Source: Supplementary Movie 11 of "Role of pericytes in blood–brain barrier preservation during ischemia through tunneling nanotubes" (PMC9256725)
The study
The authors co-culture human brain pericytes or endothelial cells with human astrocytes and ask whether these cells exchange mitochondria, by what route, and whether this matters after an ischemia-like insult.

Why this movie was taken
It belongs to the oxygen-glucose deprivation set. Astrocytes were kept 24 h in 2% O2 without glucose or serum, then returned to complete medium with healthy, untreated pericytes (reoxygenation, 24 h). No cytoskeletal drug is present; companion movies use cytochalasin D. This field was chosen for astrocytes with overtly altered shape. Blue: CellMask Orange, a plasma membrane dye loaded into astrocytes only, which can later be internalised into vesicles. Red: MitoTracker Deep Red, potential-dependent, loaded into pericyte mitochondria before co-culture. Grey: apparently transmitted light (not described in the paper). Single-panel live widefield time-lapse, 93 frames; frame interval, exact start time and scale are not given.

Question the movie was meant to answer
How do the labelled pericyte mitochondria behave over time near damaged astrocytes, and is there any exchange between the two cell types?

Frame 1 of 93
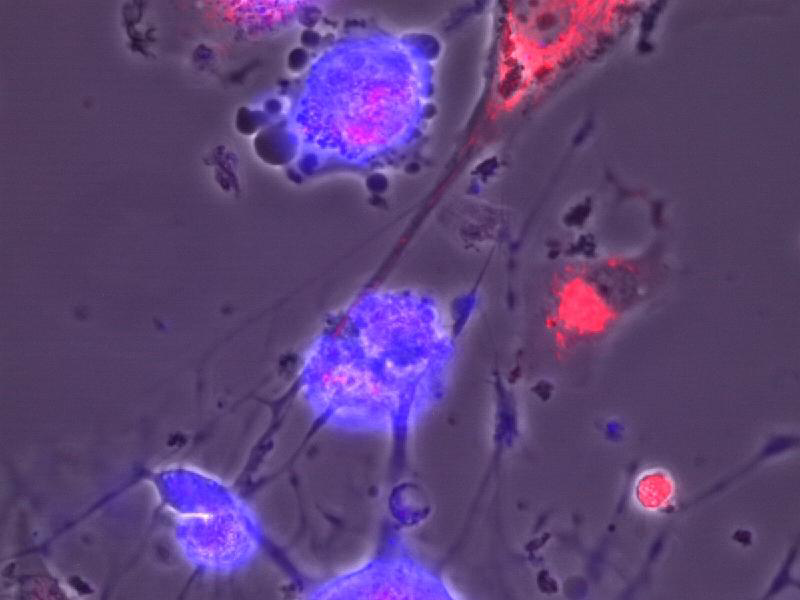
Pericytes and astrocytes share the capillary wall in the brain, where astrocyte endfeet and pericytes support the barrier. Here they meet on a dish, and the experiment asks whether healthy pericytes pass mitochondria to astrocytes injured by oxygen and glucose loss, or receive material back. In other systems, mitochondria cross between cells through thin membrane tubes, in vesicles or by engulfment of fragments.

The astrocytes are badly stressed. Most CellMask-labelled bodies have rounded up on thin, probably retracted processes, and the uppermost one carries large spherical blebs, as happens when membrane detaches from a failing actin cortex; the lowermost is still smooth and spread. Granular CellMask suggests some dye has already been internalised. One pericyte remains spread, with a mitochondrial network around its nucleus, and sends a long process to the central astrocyte; sparse mitochondria lie along it up to the contact. The same pericyte holds two small CellMask-positive specks among its mitochondria, so astrocyte membrane may already have reached it, in vesicles or stuck to its surface. A second pericyte has its mitochondria clumped beside the nucleus, and a small, round, MitoTracker-filled body may be a dying pericyte or fragment.

Distinct MitoTracker patches already lie in several astrocytes, brightest in the uppermost and also in the central one, away from the process. That could mean earlier transfer, but widefield overlap or leaked dye would look similar: MitoTracker passes from astrocytes to neurons in co-culture without the mitochondria [PMC13030966]. One frame cannot establish exchange or its direction.

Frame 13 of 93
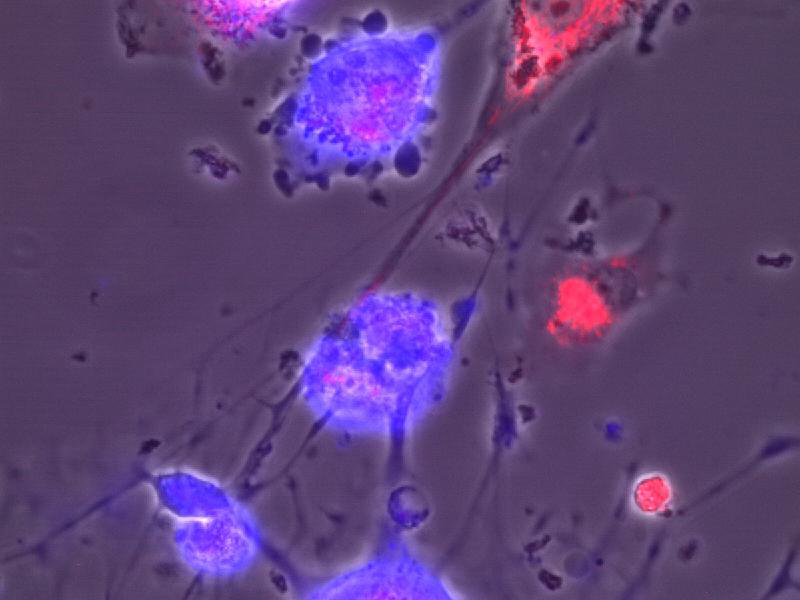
The uppermost astrocyte is still actively remodelling its surface, so it is injured but not inert. Large blebs appear and vanish within a few frames all around its edge, while the body stays about the same size. In other cells, a bleb inflates over about 10–30 s where membrane lifts off the cortex, then retracts over 1–2 min as a new cortex forms beneath it and is contracted, probably by myosin [PMC4632591]. My earlier "failing actin cortex" was therefore too strong: this cortex probably breaks locally and repairs, which needs ATP. The blebs carry no obvious MitoTracker signal, so they are not visibly exporting mitochondria. The MitoTracker patch inside this cell dims by about a quarter, so it is losing label rather than gaining it.

The spread pericyte's body has begun to draw away from the central astrocyte, while its process stays attached. Mitochondria in the process redistribute modestly: the streak overlapping the astrocyte's edge fades, while signal persists just short of the contact. This could be transport along microtubules, or a focus change. The patches inside the central astrocyte dim only slightly, so no transfer is visible yet, and the second pericyte keeps its perinuclear clump.

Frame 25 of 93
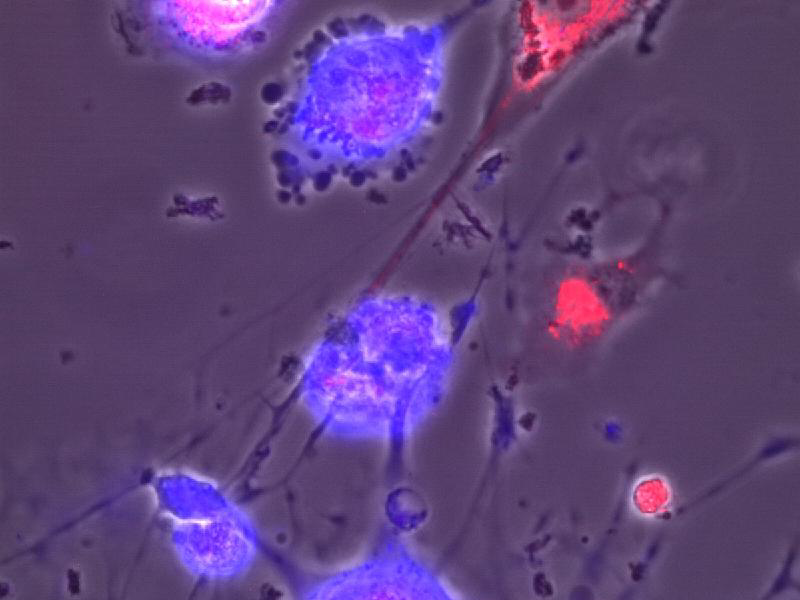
The uppermost astrocyte keeps cycling its blebs, which supports local cortex breakage and repair over a one-way collapse, but the cycling is slowing: edge movement is only about a third of what it was at the start. The large bleb on its lower edge shrinks away early in the interval, many smaller blebs take over that margin, and late on a new one inflates on the opposite flank. The shift to small blebs may mean the cortex is now sealing tears sooner, though bleb size also depends on internal pressure. Its internal MitoTracker patch goes on dimming.

At the upper edge, the cell carrying both CellMask and MitoTracker moves further into view and becomes rounder, smoother and brighter. It is probably contracting and thickening, which stacks more signal, so brightening alone does not show mitochondria arriving.

In the pericyte process, MitoTracker spreads back from the contact along the shaft and the streak over the astrocyte's edge is gone, so pericyte mitochondria are probably moving along it without visibly crossing. The pericyte body continues its slow withdrawal. The central astrocyte's patches hold their place and do not brighten, and the second pericyte's mitochondria stay clumped.

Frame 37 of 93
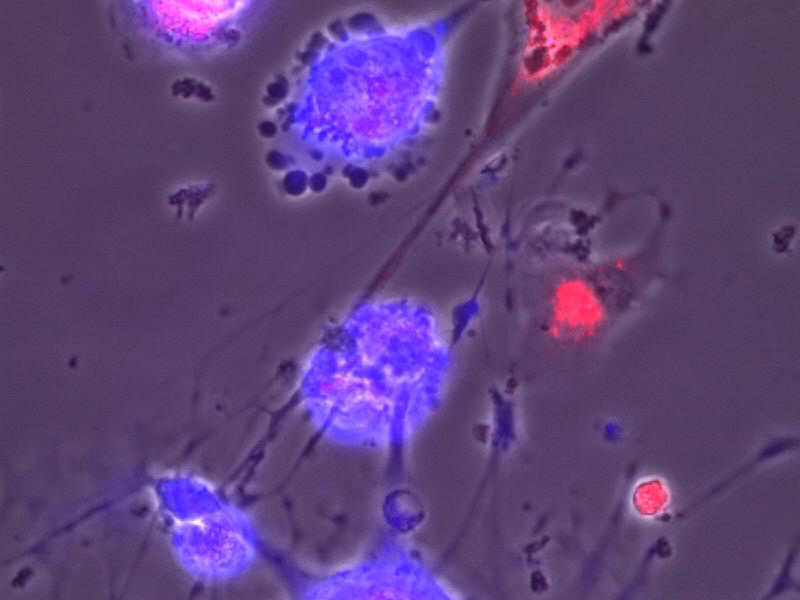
The pericyte is supplying less visible MitoTracker signal to its contact with the central astrocyte, not more. Its process first carries signal along most of the shaft, then in the second half splits into a stretch near the pericyte and a fainter one near the astrocyte, whose far end begins to pull back. The shaft itself still reaches the astrocyte, so mitochondria are probably leaving its end before the process moves, although lost potential, leaked dye or focus could contribute. Delivery would be expected to add signal beyond the contact, but the central astrocyte's patches gain nothing and the inner one weakens, so transfer is still not visible.

The uppermost astrocyte replaces the crowd of small blebs along its lower margin with several larger ones, which then hardly change. This weakens my suggestion that its cortex was sealing tears sooner; the cell is probably losing the ability to retract blebs once they form.

The second pericyte keeps its mitochondria clumped beside the nucleus, with no sign that they spread toward a neighbour, and the clump covers less area than at the start. A pale sheet drifting down through the medium comes to rest beside it.

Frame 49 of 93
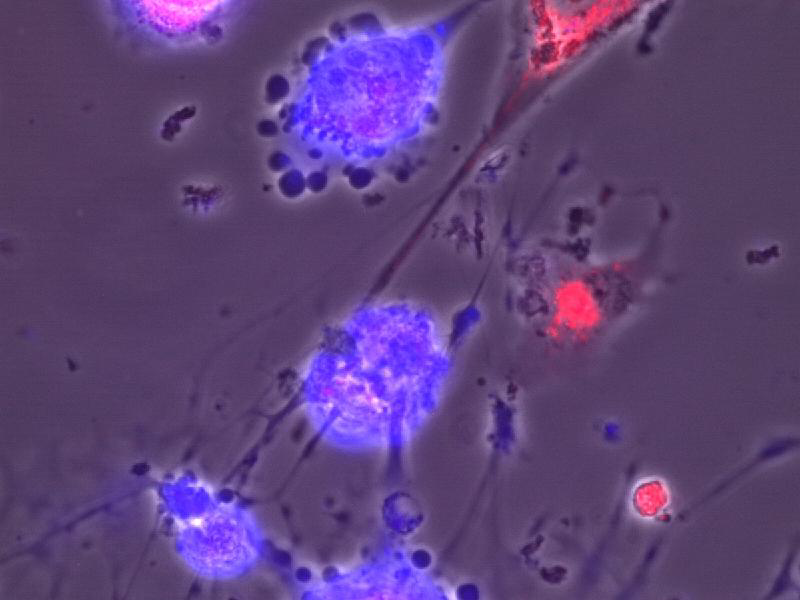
Blebbing spreads to other injured astrocytes, and they start almost together. The lowermost astrocyte, smooth until now, pushes out a shoulder bleb within the first few frames and then more along its upper margin. Over the same frames the two-lobed astrocyte buds small blebs around its upper lobe, which becomes smaller and more irregular, and the central astrocyte raises a few along the flank below its bulb-shaped process. These linked cells may share a trigger, such as tension or a change in the medium, although reoxygenation stress and dying cells could both look like this.

In the uppermost astrocyte, the main blebs mostly keep their positions and one on the flank enlarges. My picture of continuous break-and-repair no longer fits well; its cortex may be failing to rebuild inside the blebs.

The second pericyte's mitochondria remain clumped with a loose fringe, while the sheet that drifted in settles and folds against them; it is debris, not pericyte ruffles. In the spread pericyte, the two CellMask specks come closer together as the body withdraws, as vesicles inside it might. The far end of the MitoTracker in its process pulls back further from the contact. The central astrocyte's outer patch holds without gain, so transfer is not visible, and the new blebs carry no clear MitoTracker signal.

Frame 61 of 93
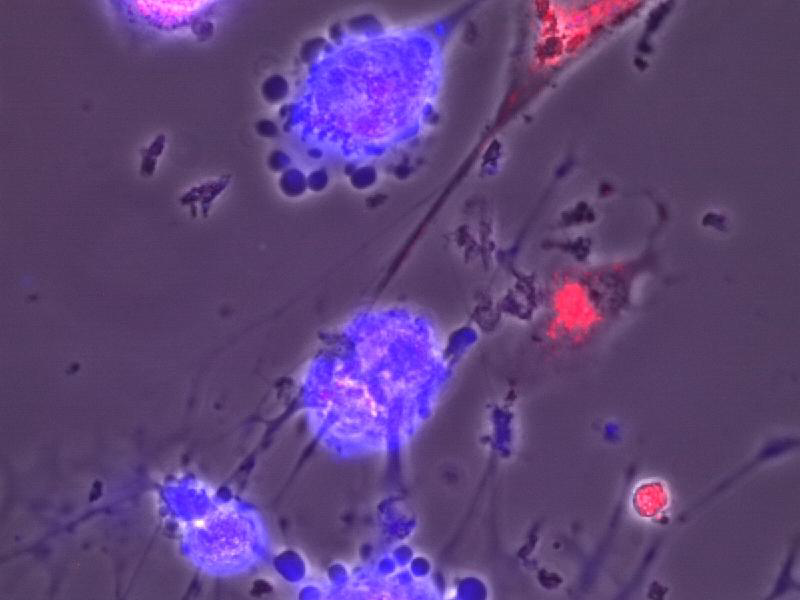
The lowermost astrocyte is now the most conspicuously blebbing cell. Blebs along its upper margin multiply and the two on its flanks swell, so internal pressure probably keeps driving fluid in where the cortex stays weak. A round, membrane-labelled body just above it keeps its ring shape at first, then dents and opens over the second half, perhaps by rupturing or deflating. The uppermost astrocyte's large blebs hardly move, which strengthens the idea that they have stalled, though stalling alone does not prove death. The small blebs on the central astrocyte's flank persist and grow slightly.

The debris sheet beside the second pericyte slides until it meets the fine thread at the tip of the central astrocyte's bulb-shaped process. That process meanwhile shortens into a rounder bulb, probably by its own retraction, and shows no clear MitoTracker gain, so this is not a new pericyte contact. The pericyte's mitochondria stay clumped and its edge draws in around the nucleus.

The spread pericyte's body keeps withdrawing, so its process looks thinner and tauter but still reaches the astrocyte. A separate stretch of MitoTracker moves back along the shaft, away from the astrocyte and ahead of the shaft's own end. The central astrocyte's outer patch persists without gain, so transfer remains unseen.

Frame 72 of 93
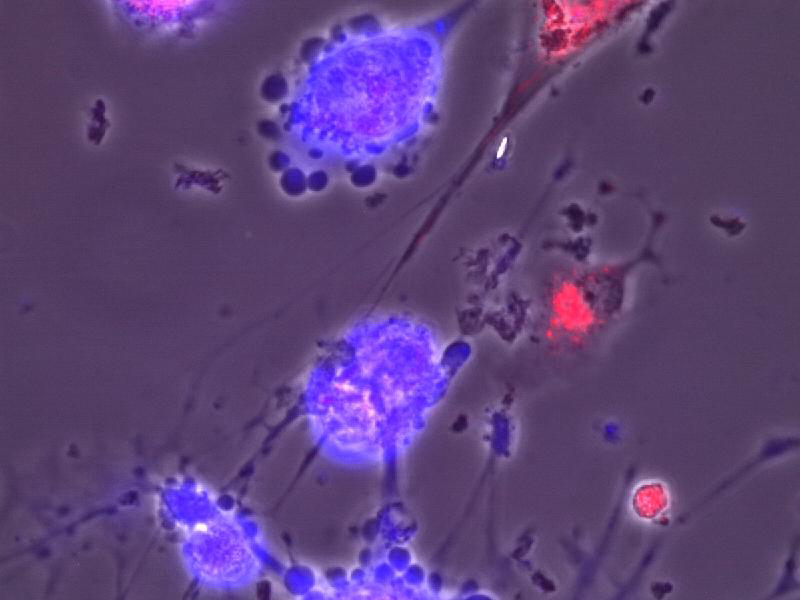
The spread pericyte starts to pull the tip of its process back from the central astrocyte. Close to the astrocyte the process narrows to fine threads, and the thick shaft behind them begins to shorten. The stretch of MitoTracker in the shaft moves the same way and stays well behind the tip, so mitochondria are travelling toward the pericyte body, not toward the contact. No signal visibly enters the threads.

Blebbing becomes plainer in the central astrocyte: small blebs gather along the flank below its bulb-shaped process and roughen its upper margin, so its cortex is probably losing attachment at more places. The bulb draws back toward the body and parts from the debris beyond it. The whole astrocyte also shifts toward the lowermost one, which widens the gap to the pericyte. Its outer MitoTracker patch, steady until now, fades to little more than the signal that accompanies CellMask elsewhere in the cell. This argues against fresh delivery, and could reflect lost potential, bleaching, breakdown or focus.

The second pericyte appears to be retracting: its outer process thins to a beaded strand, its edge draws in around the nucleus, and its mitochondrial clump keeps shrinking in area.

The uppermost astrocyte's large blebs remain stalled.

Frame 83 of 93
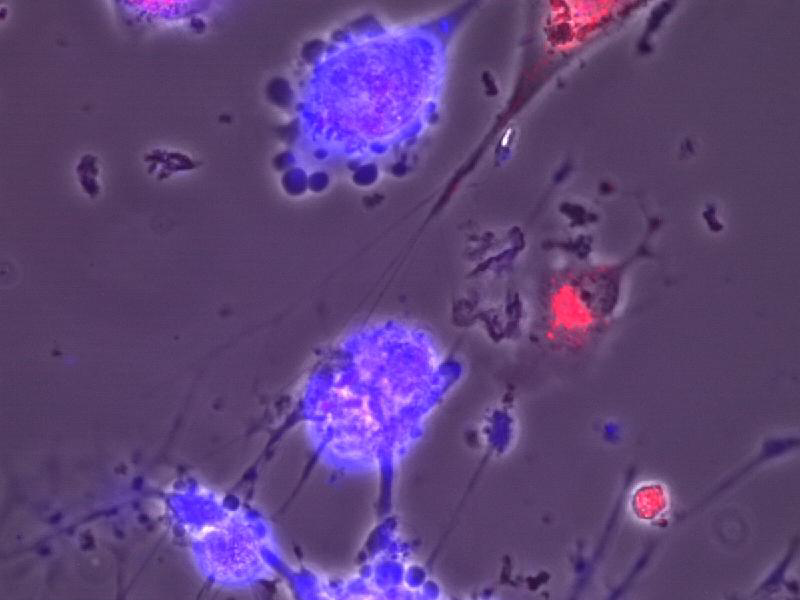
The spread pericyte is withdrawing its mitochondria-bearing process from the central astrocyte. The thick shaft shortens steadily, fastest about midway through the interval, leaving only fine threads to span the gap, while the pericyte body itself keeps moving away. This probably reflects retraction of microtubule-containing cytoplasm, with the threads remaining as membrane tethers or retraction fibres. The stretch of MitoTracker is carried back within the shortened shaft, and none is visible along the threads. The astrocyte's patches, already faint, gain nothing, so retraction leaves no detectable delivery behind, though it cannot exclude transfer before the movie began.

The central astrocyte also pulls its bulb-shaped process in until it sits almost against the body, while small blebs persist on its surface. The lowermost astrocyte loses its large, round flank blebs, showing that some blebs still resolve by retraction or deflation, and the collapsed ring-shaped body settles onto its upper margin. In the uppermost astrocyte, the lower blebs remain stalled while some on the flank soften.

The second pericyte's mitochondrial clump becomes slightly smaller and loses some of its granular fringe, consistent with further perinuclear collapse and continued stress in this cell.

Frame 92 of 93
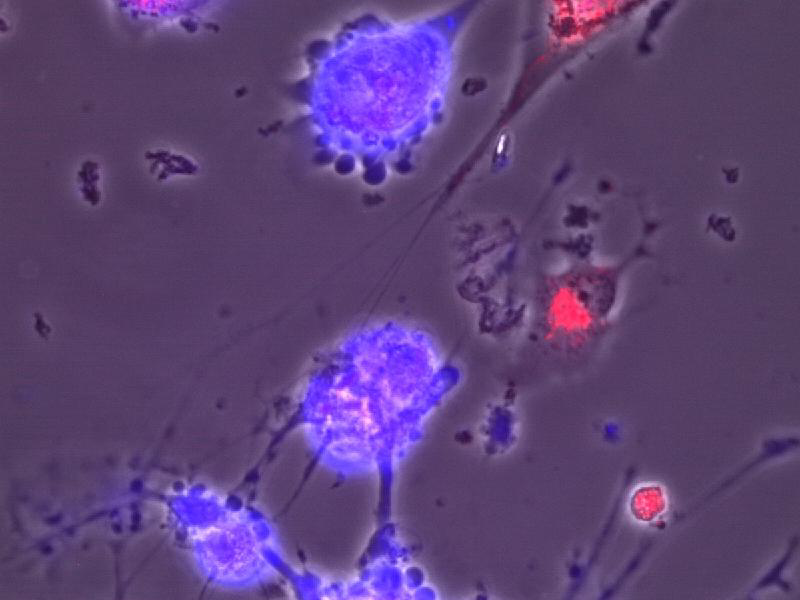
The uppermost astrocyte contracts again, so it is not as inert as its stalled blebs suggested. Its lower corner holds at first, then pulls in quickly midway through the interval, leaving a rounder body. The blebs there are carried inward with the margin, while the large flank blebs shrink to pointed remnants. Actomyosin tension or loss of adhesion could produce this rounding, so it does not show recovery.

The spread pericyte goes on withdrawing, more slowly. Its thick shaft shortens and thins a little more, and fine threads still reach toward the central astrocyte. The stretch of MitoTracker near the shaft's end is still there and has moved slightly further toward the pericyte body, so these mitochondria are being drawn home with the process. The threads carry no visible MitoTracker signal.

The second pericyte keeps its compact clump, and the central astrocyte's patches stay faint without gain. Pericyte mitochondria are therefore redistributed within their own cell, and no mitochondrion is seen to cross in this field; earlier or below-detection transfer remains possible. The CellMask specks leave the field with the spread pericyte's body, so they show that astrocyte label was in or on this cell, not when it arrived.

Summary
In the brain, pericytes and astrocytes support the capillary wall together. Here healthy pericytes with labelled mitochondria meet astrocytes recovering from oxygen-glucose deprivation. Times are frame numbers because the interval is unknown.

The injured astrocytes bleb, probably because membrane detaches from a weakened actin cortex. The uppermost one cycles its blebs fastest at the start, slows steadily until they stall at about frame 34, then contracts between 84 and 92. The two-lobed and lowermost astrocytes begin to bleb almost together at about 37–42, and the central one raises flank blebs by 49 that multiply by 72.

The spread pericyte withdraws throughout. Its body moves away from the central astrocyte from the first frames, by about half that astrocyte's diameter, while debris on the dish stays put. MitoTracker overlapping the astrocyte's edge is gone by about 20. A stretch of mitochondria then travels back along the process, ahead of the shaft's own tip, which retreats from about 60 and fastest around 76–80. Fine threads without MitoTracker remain. The second pericyte keeps its mitochondria beside the nucleus while its edge draws in and the brightly labelled area shrinks by nearly half, which suggests stress.

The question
The movie answers this partly. The pericyte mitochondria that can be followed either move toward their own cell body (frames 29–92) or stay in a perinuclear clump. I saw no labelled mitochondrion cross to an astrocyte, and the patches already in astrocytes at frame 1 fade instead of gaining signal.

In the other direction, the spread pericyte carries two small CellMask-positive specks from frame 1. They move with it and come closer together between 37 and 49. Astrocyte-derived vesicles taken up earlier would fit, but so would membrane stuck to its surface, and no arrival was seen. The second pericyte shows none.

The patches in astrocytes, and the cell at the upper edge with both labels, could come from earlier transfer, dye leakage or overlapping cells. In astrocyte–neuron co-cultures, MitoTracker, including Deep Red, reaches the neurons without the mitochondria [PMC13030966]. Brief, dim or out-of-focus transfer also remains possible.

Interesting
1. The central and two-lobed astrocytes shift toward the lowermost astrocyte, and the link from the central cell shortens (frames 1–92), while a small CellMask-labelled fragment nearby stays put. Tension along shared processes may pull injured astrocytes together. With the pericyte leaving in the opposite direction, this may help break the contact. Confidence is moderate. Cutting a link with a laser and testing for recoil, or inhibiting myosin II, would test it.

2. MitoTracker patches fade in both astrocytes, but on different schedules: in the uppermost from the first frames, in the central one's outer patch mainly after about 61. Label could be lost by depolarisation, breakdown or bleaching. In Supplementary Movie 12, an astrocyte's patch and a pericyte both lose about a fifth over 55 frames, so bleaching may contribute. Confidence is low. Genetically tagged pericyte mitochondria, confocal stacks and a lysosome marker would separate these.

3. The small round body keeps nearly all its MitoTracker throughout, while the astrocyte patches fade. It could be a rounded cell with energized mitochondria, or a dying one retaining bound dye; MitoTracker dyes bind thiol groups in mitochondria [PMC13030966]. Confidence is low. TMRM with an uncoupler, plus annexin V and a nuclear viability dye, would distinguish them.

